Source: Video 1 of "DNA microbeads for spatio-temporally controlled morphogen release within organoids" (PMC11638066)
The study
The authors make cell-sized gel beads from DNA, microinject them into retinal organoids grown from embryonic cells of medaka fish (Oryzias latipes), and test them as a light-controlled source of signalling molecules inside the tissue.

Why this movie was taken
It follows the DNA building blocks of the beads ("Y-motifs") without any signalling protein attached, for comparison with a separate movie of a labelled Wnt protein. A live, small wild-type organoid (seeded with fewer cells than standard) was injected with beads whose DNA linkers carry a photocleavable group, which UV light can cut, and was treated with UV light. Yellow: Cy3 attached to the Y-motif DNA. Magenta: live plasma membrane stain, outlining the cells. Single confocal panel, apparently one optical plane. Frames are 30 s apart; the printed clock runs from 1 to 30 min. Exactly when the UV exposure fell relative to the clock is not stated. Scale bar 50 µm according to the movie legend.

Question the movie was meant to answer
After UV treatment, where in the organoid is the Cy3-labelled DNA, and does its distribution or brightness change over time?

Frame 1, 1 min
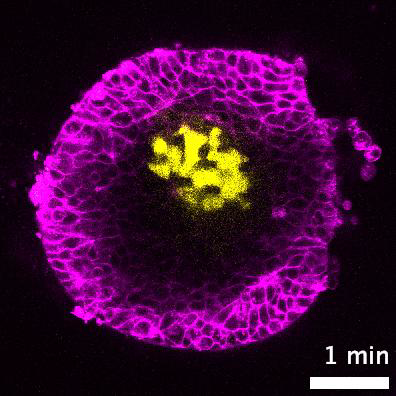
The organoid is a compact ball of medaka embryonic cells with an epithelial wall, and Cy3-labelled DNA from injected gel beads lies inside it. In intact beads, DNA linkers hold the Y-motifs in a network; UV light cuts the linkers' photocleavable groups, freeing Y-motifs to diffuse through the narrow spaces between cells. Because no Wnt is attached, the movie tests where the DNA scaffold itself goes.

The membrane stain outlines closely packed cells, many elongated roughly along the radius at the periphery, as expected of a neuroepithelium. In small medaka organoids only some domains become retinal (PMC8275126), and nothing here marks which. The outlines fade inward, probably because dye and light penetrate poorly, so the dark interior need not be an empty lumen. A few rounded cells lie detached beside one ragged edge; injection damage or ordinary shedding could explain them.

At 1 min, most detectable Cy3-DNA is in an off-centre, lobed mass about 60 µm across. Its lobes and dark gaps could be clustered bead remnants, or concentrated DNA already filling pockets around cells: the movie legend places the recording after UV breakdown, without giving the delay. A faint, grainy Cy3 haze surrounds the mass, hardly detectable in the outer cell layers; it could be released Y-motifs or scattered light. This frame cannot serve as a pre-release baseline.

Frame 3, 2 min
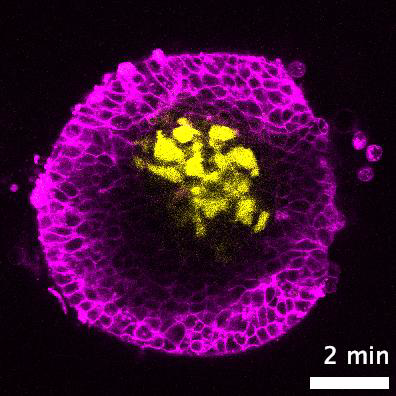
The Cy3-DNA is spreading outward from its starting mass, as expected if cut linkers are freeing Y-motifs into the spaces between cells. In the first half minute the mosaic of rim cells stays almost the same, yet the Cy3-filled area grows by about a fifth and its upper and notch-side edges advance a few micrometres. A change of focus would have altered the rim cells too.

By 2 min the DNA appears as separate, angular blocks, mostly 10-20 µm across, and the whole cluster spans roughly 80 µm instead of 60. In this second half minute the organoid also shifts or tilts: outlines change along the top, the bottom and the notch, while cells on the two flanks stay recognisable. Part of this later growth may therefore be a different slice.

The blocks' straight edges and cell-sized dark gaps suggest DNA, as gel or as concentrated solution, moulded between cells. Cell membranes would keep such pockets sharp-edged even if the gel had dissolved, so sharpness alone does not show intact beads. Faint Cy3 patches flank the blocks, but the outer cell layers still show no clear DNA signal. The blocks look near saturation, so modest loss of Y-motifs from them would be hidden.

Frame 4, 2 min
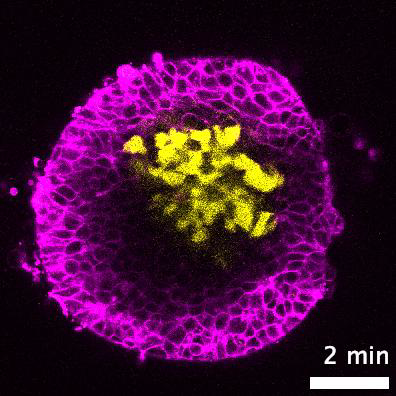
The organoid tilts or settles quickly in this half minute while its DNA deposit keeps widening. Cell outlines along the top and beside the notch are replaced and the detached cells fade together, too fast and too coordinated for cell rearrangement. Yet cells on the lower notch-side flank, and many on the flank opposite the notch, stay recognisable, so the plane has not changed equally everywhere.

In this section, the Cy3-DNA spans about 100 µm at its widest, and a separate block lies to one side, close to the inner epithelial cells. It could have lain out of plane before, or be a pocket between cells that DNA has just filled. The narrow bar at the opposite edge persists, so that deposit was not lost in the shift. A dark, cell-sized gap nearly ringed by Cy3 supports DNA packed around cells, though no membrane outline confirms a cell there.

Faint Cy3 haze now reaches the innermost cells beside the blocks. It could be freed Y-motifs between cells, or blur from DNA above or below; the outer layers still show no clear signal. New slice and real spread cannot be separated in this step.

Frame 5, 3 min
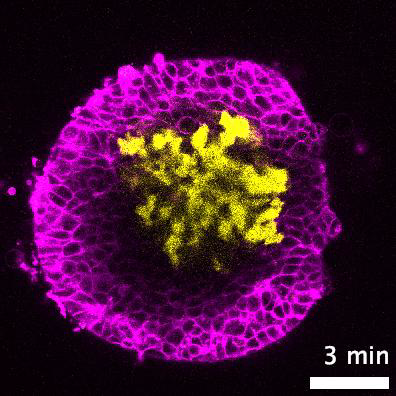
The Cy3-DNA pushes farther into the interior, most likely as freed Y-motifs or softened gel moving along the spaces between cells. The organoid is nearly steady in this half minute, with most rim cells keeping their outlines, yet the Cy3-filled area grows by about a third and new arms extend up to 20 µm farther into the dark interior on the lower side. A change of slice this small should not add so much. The deposit now spans slightly over 100 µm both ways.

The new arms are patchy and well bounded, which fits DNA channelled between cells as well as it fits pieces of gel. A rounded membrane outline, about 10 µm across, is now complete beside the upper blocks and holds little Cy3. It is probably a cell excluding the DNA, the best support so far for DNA lying outside cells. Blocks near the inner epithelium are brightest and the middle is grainier, from poorer light penetration or from DNA leaving the centre. None is clear yet in the outer layers, so the spread is still confined to the inner part of the organoid.

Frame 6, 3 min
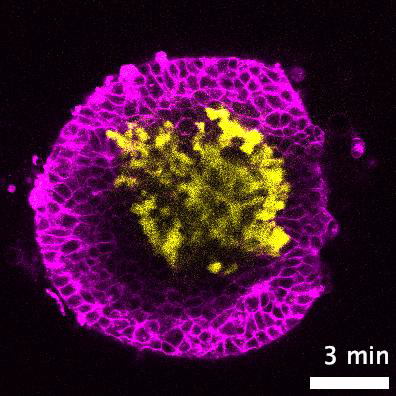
The DNA deposit keeps widening, now about 115 µm across, while its brightest part moves from the centre to the margin. The organoid shifts again, but toward its starting level: lower and opposite-flank cells come to resemble those at 1 min more closely, and a blurred detached cell sharpens. The rounded cell beside the upper blocks is still outlined and largely free of Cy3.

The brightest Cy3-DNA now forms a discontinuous, notched rim against the inner epithelial cells, around a dimmer, grainier core. This suggests that DNA has spread across a loosely packed interior or a pocket opened by injection and is held up at the tighter cellular wall, filling its irregularities. The centre loses brightness as the margin gains reach, as outward movement would produce, although a different slice or poor light penetration could add to it. Cy3 still drops sharply at the epithelium, with no clear signal in the outer layers, so the outer wall has not visibly been crossed.

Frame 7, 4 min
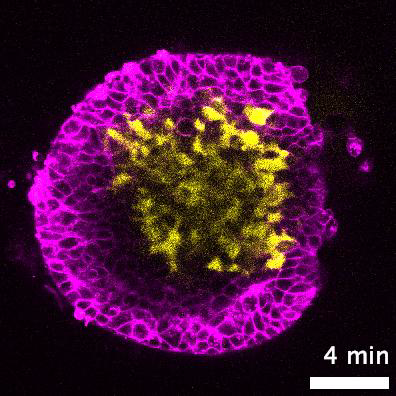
The Cy3-DNA has clearly spread through the interior since the start. The organoid has settled back near its original level on the lower side and the side opposite the notch, where rim cells seen at 1 min are recognisable again. Beside those same cells, the lower edge of the Cy3 deposit now lies about 40 µm farther out and the edge opposite the notch about 25 µm farther. A mere change of slice cannot easily explain that, so much of the spread is real movement of DNA.

The marginal Cy3 now appears as separate wedges, and a sharp-cornered, near-saturated block sits among inner epithelial cells that showed no DNA there before. Its pointed shape suggests DNA filling gaps between cells, either as gel or as concentrated solution bounded by membranes. The core is dimmer and patchier, as expected when its DNA moves outward; bleaching could contribute. Grainy Cy3 also overlies a few innermost cells, probably in the clefts around them.

A very faint Cy3 haze is new in the medium outside the notched edge. It is probably DNA leaking through a gap, perhaps the injection track, though an out-of-focus fragment is possible. The intervening outer cells show no clear Cy3 path in this plane.

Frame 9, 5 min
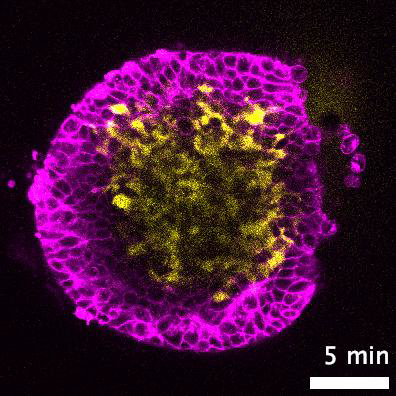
The DNA is advancing into narrow gaps between inner cells while its concentrated blocks thin out. Most rim cells keep their outlines over this minute, so the change is mainly in the DNA. The deposit's lower edge moves outward by about 10-15 µm, the whole spans roughly 130-140 µm, and the near-saturated area falls by more than half. Thinner strands and arcs replace several blocks, around dark, cell-sized gaps beside the inner epithelium. Freed Y-motifs leaving dense pockets and running along clefts would do this; softened gel creeping between cells is also possible. A compact block about 10 µm across appears at the edge opposite the notch, which slight focal movement or local filling could explain.

The Cy3 haze in the medium outside the notch has become more than twice as bright and wider. A round object beside the detached cells now stands out as a dark gap in it. Such exclusion favours soluble DNA surrounding the object over blur from a distant fragment, though a shadow within blur is possible. Y-motifs are probably leaking through a break, yet no Cy3 path crosses the outer cells in this plane.

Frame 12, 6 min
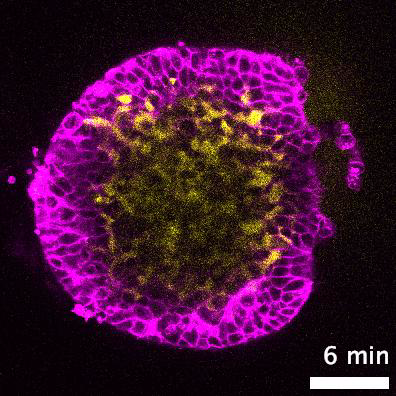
The Cy3-DNA now lies mainly in narrow clefts between cells, including inner layers of the epithelium itself, and its lower edge has moved another 15 µm or so outward among rim cells that remain mostly recognisable. A complete Cy3 ring surrounds a dark, cell-sized space beside the upper epithelium, fine strands trace the inner margin on the side away from the notch, and a tiny wedge sits where epithelial cells meet, about 20 µm from the organoid surface. In zebrafish embryos, extracellular proteins likewise move faster in open cavities than in the interfaces between cells (PMC9569377); slow passage through clefts could explain why DNA lingers here in compact deposits.

The compact block at the deposit's edge fades and the core loses about a fifth of its signal, which fits loss of Y-motifs by spreading, with bleaching possible. One block beside the notch stays bright, so the dense deposits do not all empty at the same pace.

The Cy3 haze next to the notch holds steady, but in the medium farther away it roughly doubles, so DNA that has left the organoid is diffusing outward. Faint membrane stain now shows near the dark gap within the haze, so a cell probably excluded the DNA there.

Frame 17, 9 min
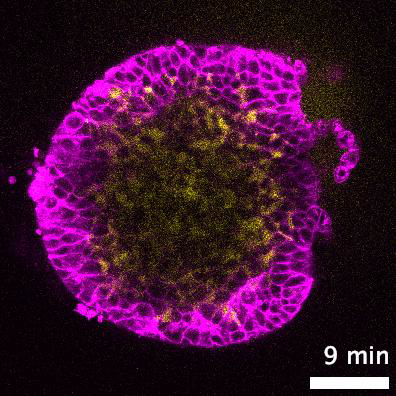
The Cy3-DNA is becoming less concentrated in its remaining blocks while persisting in clefts between inner cells, which fits loss of Y-motifs as they disperse. The block beside the notch fades mostly after 7 min. Many neighbouring epithelial cells stay recognisable and their membrane stain remains strong, making a simple loss of focus less convincing. Still, outlines keep shifting slightly, so the plane may be leaving the block, and Cy3 bleaching remains possible.

The core also loses about a quarter of its signal, yet a thin strand persists between cells on the notch side, and new Cy3 patches appear by 8 min among cells at the opposite inner margin. On the lower side, Cy3 reaches deeper into the epithelium as well. Such patches could be DNA arriving along clefts, or trapped DNA revealed by slight focal shifts. The outermost cells still show no clear Cy3.

The haze next to the notch peaks at about 7 min and then eases, while Cy3 in the medium above the organoid nearly doubles. This delay with distance is what soluble DNA diffusing away from a leak should produce; blur from a fragment would not travel. Membrane-stained material now bridges the organoid and the detached cells near the former dark gap, supporting a cellular obstacle there.

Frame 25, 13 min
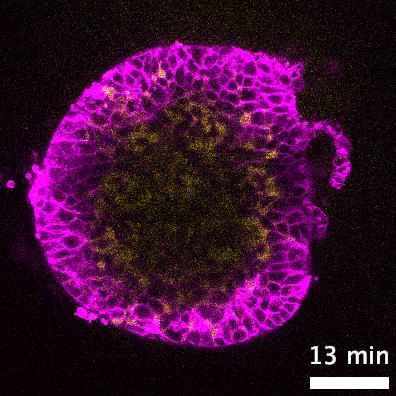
The organoid interior keeps losing Cy3 signal gradually, consistent with Y-motifs dispersing through clefts and out into the medium. The core loses about a quarter of its signal, in steps too small to pick out a single release event, while membrane stain stays strong, so simple defocus explains the decline poorly. The haze beside the notch falls to less than half, whereas Cy3 in the medium above the organoid peaks only around 11 min and, beyond the side opposite the notch, still rises slightly. A leaking source that is running down, with its DNA spreading around the organoid, fits this order; bleaching may add to the interior loss but cannot make distant medium brighter.

DNA remains longest in clefts: the block beside the notch persists, dimmer, and small deposits continue between inner cells. Patches also appear within about 10 µm of the lower surface, the first clear Cy3 so near the outer cells. They follow several minutes of outward advance on that side, and many lower cells keep their outlines, so DNA arriving along clefts is at least as likely as trapped DNA drifting into view, although the patches are discrete.

The detached cells now join the organoid in a continuous curved strand. They are probably a peeled or protruding strip entering the plane, rather than cells migrating back.

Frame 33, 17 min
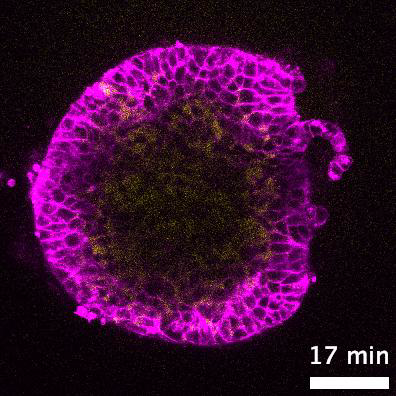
The organoid keeps slowly losing Cy3-DNA from its inner cell layers, as expected if cut Y-motifs continue to disperse from residual gel. The last compact deposits beside the notch shrink one after another: the upper one is reduced to a trace by about 15 min, and its neighbour thins to faint specks by 17 min. The core changes less, remaining a dim, patchy haze, so most of the visible decline came earlier.

Cell outlines still change slightly, but elongated cells next to the notch can be followed throughout, so focal drift has probably slowed. Against the general fading, a Cy3 patch on the opposite upper side stays bright within about 10 µm of the surface. Uniform bleaching alone would not spare it, but slight drift could bring more trapped DNA into view. No advancing front appears among the outer cells.

The curved strand stays attached and resolves into a row of rounded cells, supporting a protruding strip rather than migrating cells.

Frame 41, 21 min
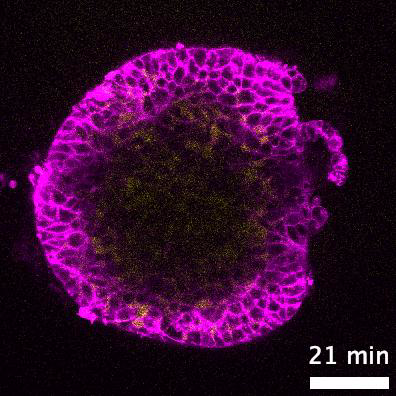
The Cy3-DNA declines more slowly now: small deposits persist in clefts between inner cells while the dim core loses roughly a sixth of its signal over four minutes. The most mobile Y-motifs have probably already dispersed, leaving residual gel or DNA trapped between membranes, although steady bleaching of what remains would look similar. Specks beside recognisable cells next to the notch persist for the whole four minutes and even look slightly stronger around 20 min, so neither bleaching nor diffusion is removing them quickly.

The upper patch near the surface, which I used against uniform bleaching, fades to little or nothing by about 19 min, so that argument is weaker. Meanwhile, compact patches strengthen modestly on the lower side, in a region that already held Cy3, some within 5-10 µm of the surface. Slight tilt or drift probably swaps trapped deposits in and out of the plane at both sites; fresh transfer through the tissue would need a connecting path or gradient, and none appears now.

The cell strand stays attached but changes shape at its tip, which fits a flexible protrusion moving through focus.

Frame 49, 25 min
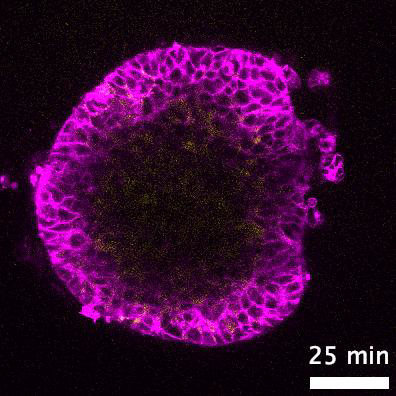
The organoid continues to lose its remaining Cy3-DNA, left as a dim haze in the core and as small deposits in clefts between cells. The core is faint, but it still loses nearly a quarter of its signal over four minutes, a larger share than in the preceding four, so the loss has not stopped. Beside the notch, one of the two main specks fades by about 24 min while the other weakens but stays among roughly the same cells. This fits slow escape from residual gel, though bleaching or a slight focal shift could do the same.

On the lower side, the brightest patch near the surface shrinks as another appears farther along the rim. Local outlines change there too, and no Cy3 trail links the sites, so drift through trapped DNA remains likelier than transport. No local Cy3 haze now stands out at the notch; only a weak, broad background remains in the medium, so the leak has probably slowed and its DNA has mixed into the surroundings.

The strand's tip sharpens into a cluster of rounded cells and almost separates from its neighbours in this plane; it may be bending through focus rather than breaking off.

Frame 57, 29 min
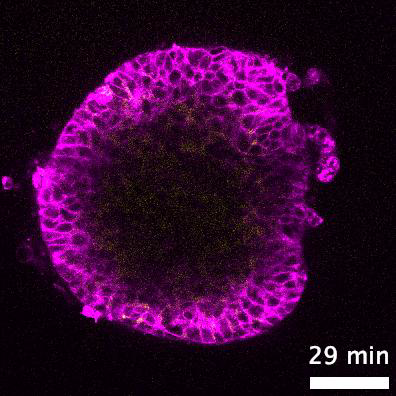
The organoid still holds a small, slowly released or trapped fraction of the Cy3-DNA, and the dispersed fraction in the core declines only slightly. Beside the notch, the main speck stays at the junction of recognisable cells for all four minutes, and a second returns a few micrometres away from about 26 min. This weakens my reading of the earlier speck's fading as slow escape, because DNA that had diffused away should not reappear; a small focal shift is likelier. The cells there also become more sharply outlined.

On the lower side, one patch near the surface fades while discrete deposits farther along persist. Near the upper surface, Cy3 strengthens over a brightly membrane-stained patch from about 27 min. It could be DNA in clefts or taken up by cells, but one optical plane cannot separate these. No gradient links it to the core.

The strand's tip stays attached, so bending through focus explains its near-separation better than breakage. Bright membrane-stained spots within it could be dye-loaded vesicles or fragments of damaged cells.

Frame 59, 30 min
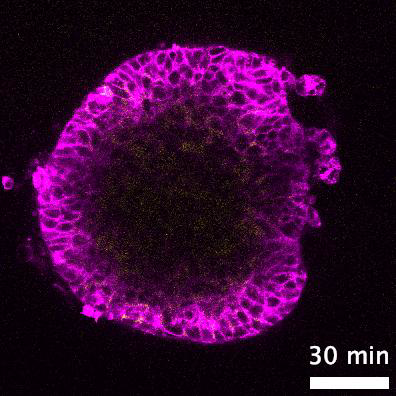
The organoid ends the movie with only a weak remnant of its Cy3-DNA: a dim, patchy haze in the core, almost unchanged over this minute, and small deposits between cells. Beside the notch, both specks weaken while the rounded cells around them are replaced by other outlines, and a blurred detached body nearby sharpens into a brightly stained cell or small cluster. These changes together point to a small local focal shift rather than a burst of DNA release. The lower deposits persist near the surface, and the upper patch shrinks.

Over 30 minutes, a dense mass about 60 µm across became a weak signal spread through nearly the whole interior, reaching clefts close to the lower surface and, transiently, the medium outside the notch. The spread was quickest before 6 min, and Cy3 in the medium rose later the farther it was from the notch, so dispersal of soluble DNA is well supported. How much of the later fading is dilution and how much is bleaching stays unknown. Without an uncut control, a known UV time or unsaturated early images, the released fraction and its rate cannot be measured here.

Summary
The beads are gels of Y-motif DNA joined by photocleavable linkers, so UV should turn them into soluble DNA that moves through the spaces between cells; the movie legend places the recording after this breakdown. At 1 min, dense Cy3-DNA lies inside the organoid as a lobed mass about 60 µm across. Its edge then advances: the DNA spans 110-120 µm by 3 min and 130-140 µm by 5-6 min, outlining dark, cell-sized gaps, so it is probably mainly extracellular. On the lower side it reaches within about 10 µm of the surface by 10-13 min. Cy3 appears in the medium beside the notch at 4 min and peaks there near 7 min; above the organoid it peaks near 11 min, and on the opposite side later still. Blocks and core fade steadily, leaving a dim remnant at 30 min.

Release and dilution of Y-motifs explain this course best. The organoid did tilt or shift between 2 and 4 min, but it returned near its starting level on two sides, where the same rim cells now faced a much wider deposit. The DNA also grew in steps when the cells hardly changed. Focal shift therefore accounts for only part of the early change, while bleaching may add to the later fading.

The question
The movie largely answers this. Cy3-DNA is first concentrated in the interior (1 min), then broader and weaker in the core and in clefts between inner cells (3 to 6 min), then also in outer clefts on the lower side and in the medium (9 to 13 min), and finally a faint remnant (30 min). Brightness in this plane falls strongly, mostly before about 17 min. It does not show how much DNA was released or when, because the UV time is unknown, early blocks look saturated and no uncut control is shown. In the companion movie, labelled Wnt is still widening within its organoid after 2 h, which suggests slower spread, but different labels and imaging prevent a strict comparison.

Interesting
First, the Cy3 haze starts outside the notched edge (4 to 6 min) and arrives later in more distant medium, so soluble DNA probably escapes through a local break, perhaps the injection wound. I am fairly confident of DNA in the medium, but unsure of the route. Fast z-stacks and an inert tracer in punctured and intact organoids would test this.

Second, Cy3 patches near the lower surface (from about 11 min) partly persist at 30 min while the core fades. DNA could be trapped in clefts, or could bind or enter cells. I favour trapping, with low confidence. DNase added outside the cells, together with an endosome marker and z-stacks, could separate these.

Third, a curved strand of cells projects beside the notch (21 min), and its end resolves into rounded, brightly stained, vesicle-like clusters (30 min). It may be epithelium peeled by injection, with damaged cells; I am moderately sure of a protrusion, but damage is a guess. Viability and caspase dyes in mock-injected and uninjected organoids would test it.

